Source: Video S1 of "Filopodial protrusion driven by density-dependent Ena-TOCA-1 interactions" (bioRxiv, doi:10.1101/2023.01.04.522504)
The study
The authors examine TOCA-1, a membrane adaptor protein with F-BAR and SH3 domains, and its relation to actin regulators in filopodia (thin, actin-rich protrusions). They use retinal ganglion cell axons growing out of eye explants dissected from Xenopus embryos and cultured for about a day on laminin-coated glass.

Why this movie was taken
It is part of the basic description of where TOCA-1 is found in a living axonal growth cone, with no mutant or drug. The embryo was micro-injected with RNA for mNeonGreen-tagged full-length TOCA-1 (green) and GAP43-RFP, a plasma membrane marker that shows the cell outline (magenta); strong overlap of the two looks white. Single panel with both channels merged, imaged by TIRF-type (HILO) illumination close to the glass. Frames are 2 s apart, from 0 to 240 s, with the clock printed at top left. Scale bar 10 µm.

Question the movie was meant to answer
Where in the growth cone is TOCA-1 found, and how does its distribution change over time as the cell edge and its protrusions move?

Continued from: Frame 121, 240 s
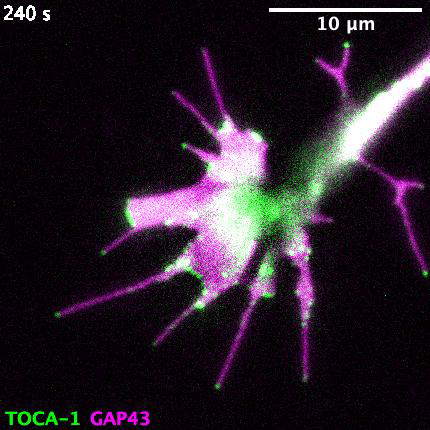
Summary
The growth cone continually remodels its edge, probably through actin assembly opposed by retrograde flow and contraction, while its filopodia lengthen and shorten independently. TOCA-1 occupies a diffuse central pool, probably cytosolic, and concentrates in puncta at the edge and at some filopodial tips (0 s). Veils were mostly receding at 8 s. From 20 s, local veils and sleeves advanced along existing filopodia with TOCA-1 at their fronts, and by 58 s puncta had merged into bands. Protrusion then moved among sites: the notch beside the longest lower filopodium filled, receded by 100 s and refilled by 124 s. One lower filopodium grew about 4.5 µm by 110 s, then lost its tip TOCA-1 and shortened by 1 µm. TOCA-1-tipped spikes appeared near 114 s and 158 s; the second lengthened to 186 s, then merged with the curved filopodium by 200 s. From 190 s, a banded veil grew along that filopodium until 240 s while its tip barely moved. Although other webbing collapsed, the membrane footprint near the glass grew by at least a quarter, mostly after 120 s, and its centre shifted about 1 µm away from the axon. This could be spreading or membrane settling onto the glass.

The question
The movie answers the question clearly for location, and partly for how TOCA-1 relates to movement. TOCA-1 concentrates at veil edges, filopodial bases, some tips and some shaft puncta, as well as in the central pool (0, 58, 124, 172 and 240 s). Some puncta behind the edge drift inward at roughly 0.06-0.1 µm/s (34-46, 76-92 s), as retrograde flow or endocytic carriers might. Edge signal shifts between puncta and bands within seconds, often accompanying advance (58, 72, 124, 210-240 s), but also marks receding edges (8, 84, 240 s). At tips the link with growth is clearer. Across seven filopodia, tip TOCA-1 relative to GAP43 correlates with tip velocity (mean r about 0.4, none for GAP43 alone). Tips in the brightest third of time points were extending 28% of the time and retracting 4%; in the dimmest third, 4% and 19%. Most tips were stalled at any moment, and labelled tips can stall or shorten (longest lower filopodium, 228 s). In the study's companion movie, SH3-mutant TOCA-1 keeps the central pool but lacks comparable tip and edge puncta, so these are not simply thicker cytoplasm. One growth cone with tagged, introduced protein cannot show cause or frequency, and distance from the glass affects brightness.

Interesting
1. TOCA-1 sometimes brightened before growth: at one notch (52-58 and 120-124 s) and at three tips, where recruitment at 114-118, 162-166 and 204-208 s was followed by extensions of about 0.7-1.8 µm. Recruitment could prime actin assembly, or report an earlier signal. Overall, signal and tip speed have no consistent lead, so confidence is moderate for the order at these sites and low for cause. In other growth cones of this type, Ena at tips correlates with tip movement in only some filopodia (PMC5626553). Imaging Ena and TOCA-1 together, then acutely inhibiting N-WASP or Arp2/3, would test this.

2. Sleeve puncta travelled outward at about 0.13-0.2 µm/s on filopodia whose tips barely moved or shortened (20, 72, 84 s). Veils may climb existing bundles by their own actin assembly. Confidence is good for the movement and low for the mechanism. Imaging actin speckles with GAP43, then inhibiting Arp2/3 or myosin motors, could separate assembly from transport.

3. TOCA-1 clusters on veils sometimes became tips of new spikes (108-114 and 158-172 s), perhaps seeding filopodia. The related CIP4 also sits at tips of protruding filopodia and veils in cortical neurons, yet inhibits neurite outgrowth (PMC6549137), so location alone does not reveal function. Confidence is low to moderate because membrane recession helped expose the spikes. TOCA-1 depletion rescued with wild-type, F-BAR-mutant or SH3-mutant protein could test whether initiation rates change.

